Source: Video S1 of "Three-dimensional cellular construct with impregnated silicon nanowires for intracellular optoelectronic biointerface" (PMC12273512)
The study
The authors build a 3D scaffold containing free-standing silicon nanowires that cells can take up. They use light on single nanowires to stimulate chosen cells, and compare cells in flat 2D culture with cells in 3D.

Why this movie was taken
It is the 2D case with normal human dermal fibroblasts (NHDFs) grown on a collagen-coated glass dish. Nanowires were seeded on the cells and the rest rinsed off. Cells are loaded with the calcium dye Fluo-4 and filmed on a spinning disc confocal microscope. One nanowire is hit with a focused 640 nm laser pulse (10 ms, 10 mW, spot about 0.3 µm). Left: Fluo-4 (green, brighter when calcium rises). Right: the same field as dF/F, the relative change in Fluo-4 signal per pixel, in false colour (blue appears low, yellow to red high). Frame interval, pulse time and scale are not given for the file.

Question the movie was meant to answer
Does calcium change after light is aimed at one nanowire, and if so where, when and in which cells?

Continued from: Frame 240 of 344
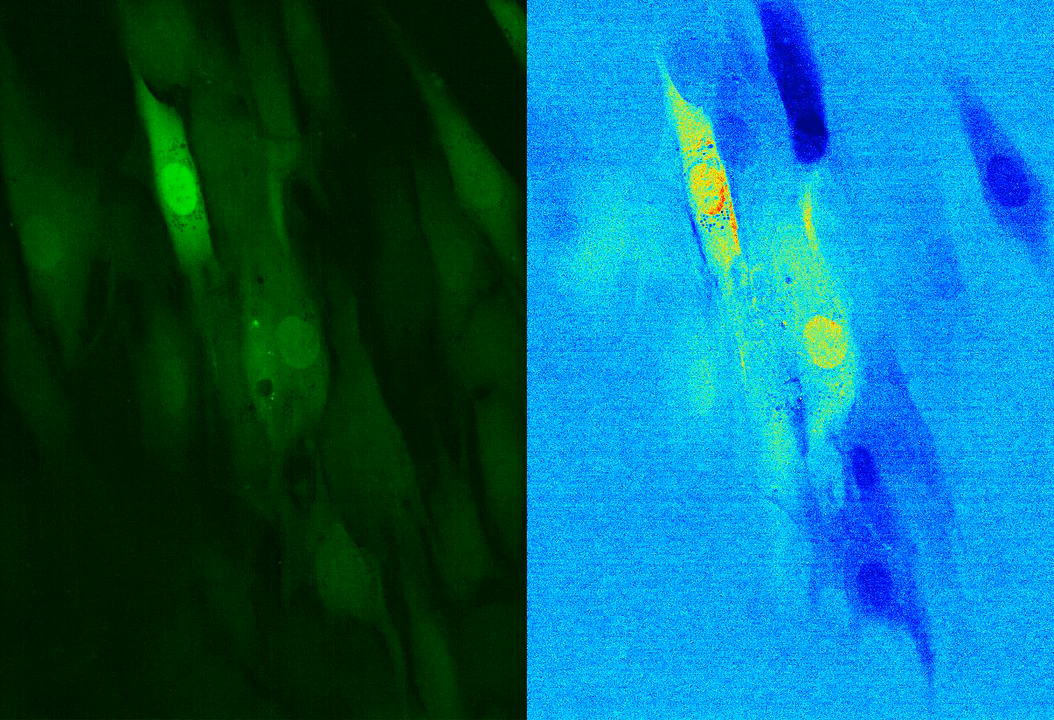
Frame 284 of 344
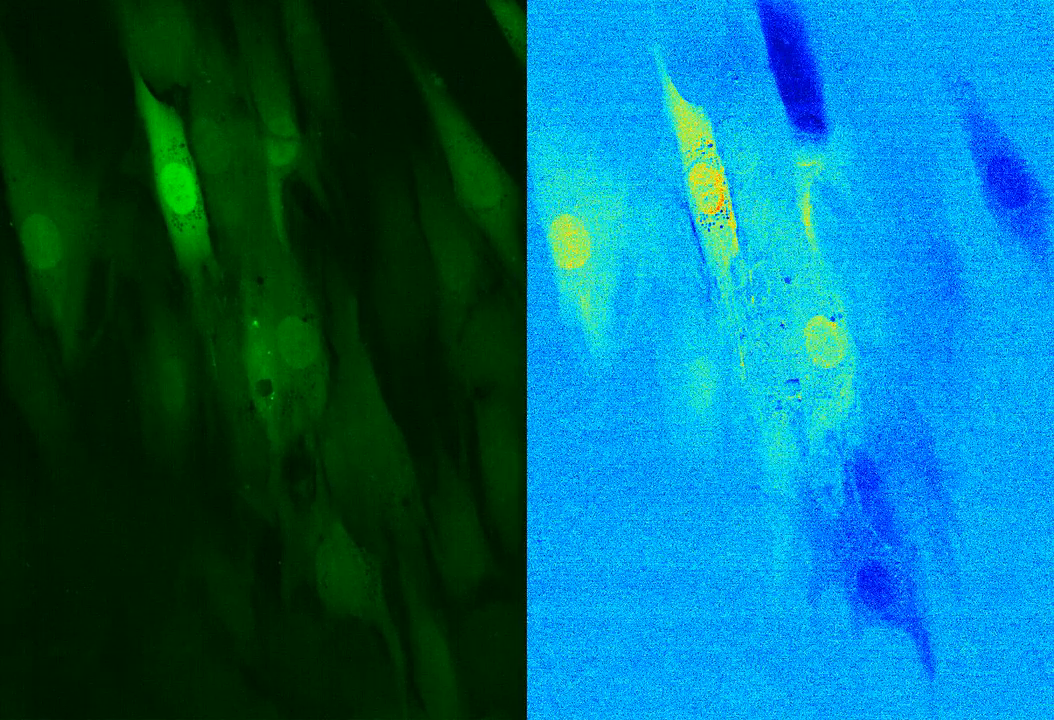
The calcium response keeps recruiting neighbours as the first cells recover. In the outermost left-hand fibroblast, Fluo-4 keeps climbing: its nucleus fills and overtakes the surrounding cytoplasm, and the signal reaches down the tapering lower end. The second left-hand cell stays at a low plateau or fades slightly. Calcium leaking in passively should dwindle with distance, so the farther cell's stronger rise suggests it is amplifying the signal with its own store release, probably IP3-driven; released ATP could explain its response across the gap, though unseen thin contacts are possible.

The slow wave in the cell above the central cell moves from the tail into the nucleus: Fluo-4 fills the part nearest the tail first and then begins to fill the part beyond a crease, a nuclear fold or an overlapping cell edge, while the rest of the body stays low. In the speckled strip, the low dF/F fades along the tapering tail as well. The cells below and to the right also read somewhat less low, without a sharp front.

The central cell continues to fade, nucleus included, and the slender cell has begun a slight decline, so clearance follows the order of activation only loosely. A small dye-excluding body becomes distinct at the edge of the central nucleus, near frame 265; vacuole formation or movement into focus would both explain it.

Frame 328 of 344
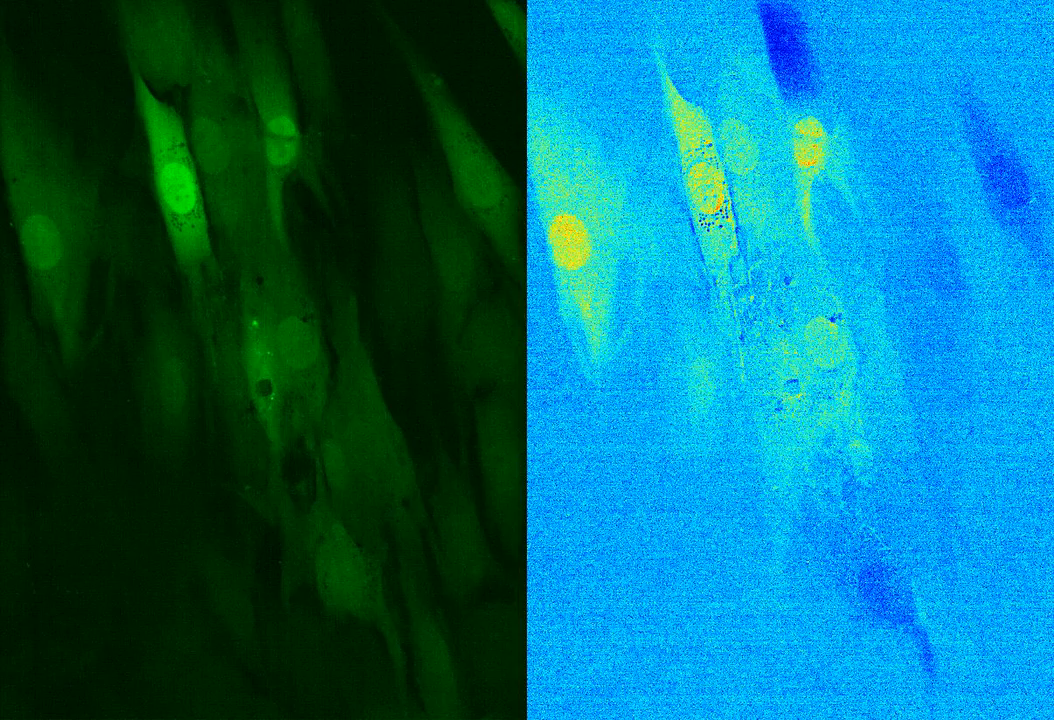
The slow calcium wave passes through the nucleus of the cell above the central cell and on into the body. Fluo-4 levels off in the part of the nucleus nearest the tail as the part beyond the crease catches up, and the low-reading cytoplasm retreats upward behind a fairly distinct boundary. Traced from the tail tip, this front has moved at roughly a third of the speed of the original waves, so each step of store release is probably weaker or slower to trigger, as expected if only a little IP3 or calcium crosses a contact.

Below the central cell, the nearer nucleus loses its low reading before the farther one, giving that rise a direction that was not evident before. The far-right cell also reads slightly less low, but more evenly, so released ATP or baseline drift is possible. The tail of the speckled strip brightens further, even as the central cell beside it fades.

The outer left cell stays high, its nucleus still climbing slightly, while the central nucleus fades and the slender cell more slowly: clearance behind, recruitment ahead.

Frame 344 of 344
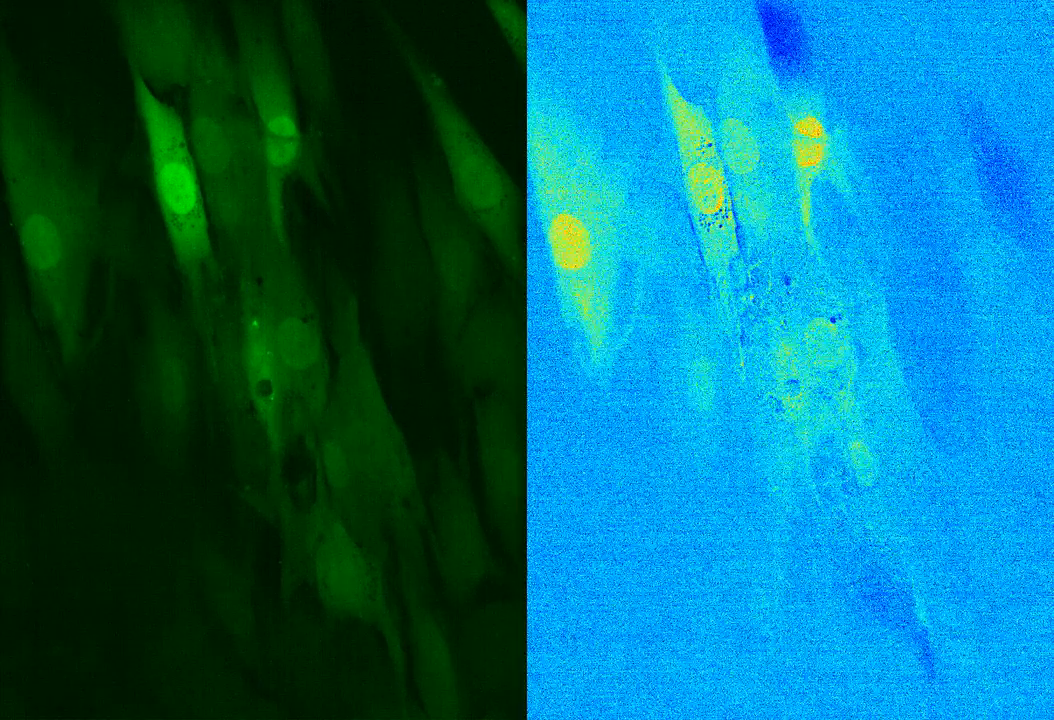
The response is still recruiting fibroblasts as the movie ends, while the first responders recover only in part. In the cell above the central cell, the slow wave has passed the nucleus: Fluo-4 rises further beyond the crease and the low-reading cytoplasm retreats upward; the far end remains lowest but has begun to brighten slightly. Below the central cell, the nearer nucleus now stands above its surroundings, and the farther cell body reads less low.

The far-right cell also rises, evenly and without a front, to about a quarter above rest. Because the cell-free background and a resting cell near the right edge barely change, field-wide drift is a weaker explanation; released ATP or unseen contacts are more likely. The outer left cell holds near its plateau. The central cell's origin has lost about two-thirds of its Fluo-4 rise, but its nucleus keeps about 70%, although dF/F there looks close to neutral because the baseline includes the response. The slender cell fades very slowly.

Overall, calcium rose at one site, crossed two cells steeply, then reached neighbours slowly. That fits stimulation of one nanowire, but without a pulse mark or a no-nanowire control, the movie alone cannot prove the cause.

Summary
Resting fibroblasts hold cytosolic calcium low by pumping it into the endoplasmic reticulum and out of the cell. These cells stayed quiet through frame 115. At frame 116, from one image to the next, calcium rose in a round patch spanning two adjoining fibroblasts, then swept steeply through both, filling both nuclei by about frame 160. Such a front probably needs regenerative release from the endoplasmic reticulum, likely through IP3 receptors. The pair then held a plateau, interrupted by focus losses near frames 173 and 193.

Recruitment began earlier than a two-cell response would suggest. The tail of the cell above the central cell was lit at its tip by about frame 165, and left-hand neighbours were 30 to 50% above rest by frame 190. The nearer left nucleus reached half of its rise near frame 198, the outer left nucleus near frame 236. A slow wave climbed the upper cell through its nucleus and into its body. A tapering speckled strip over the central cell, probably a separate thin cell, filled late. By frame 344 the central cell's origin had lost about two-thirds of its rise, its nucleus only about 30%, and the slender cell little. Probably gap-junctional messengers or released ATP link the cells; dermal fibroblasts are known to release ATP through pannexin 1 and to carry P2X7 and P2Y2 receptors [PMC7865282]. No frame interval is given, so times are in frames.

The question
Largely answered for where, when and which cells. Calcium changes abruptly at a single site at frame 116 in two fibroblasts, then spreads to the upper cell, two left-hand cells, the cell beside the slender one, and later the cells below the central cell; the far-right cell rises by about a quarter. The cause is not shown: the pulse and target nanowire are unmarked, and this movie has no light-only control. The dF/F baseline in the early responders matches their average over the clip, and the far-right cell still reads below neutral at its brightest, so the reference was probably averaged over a recording longer than this clip. Its values are not simple rises from rest.

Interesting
1. The outer left nucleus gains about 140% in Fluo-4, the nearer left nucleus about 90% and sooner. The outer cell may amplify the signal through its own stores, or have more ATP receptors. The difference is clear; the mechanism is a guess. Test with gap-junction blockers, apyrase or purinergic antagonists, and store depletion.

2. The upper cell's wave travels at about a third of the speed of the first waves, taking some 170 frames from its tail tip to the far side of the nucleus. Weak IP3 supply across a contact could delay each release step. The slowing is fairly certain, its cause is not. Test by uncaging graded IP3 in single cells and imaging endoplasmic reticulum calcium.

3. A small dark body appears beside the origin between frames 140 and 148, about 30 frames after the rise, and stays; another becomes distinct at the central nucleus near frame 265. They could be vacuoles from membrane repair or stress, or organelles moving into focus. The timing and place of the first make a link to the stimulus plausible, but confidence is low. Test with z-stacks, membrane and lysosome markers, a membrane-impermeant dye, and light-only controls.

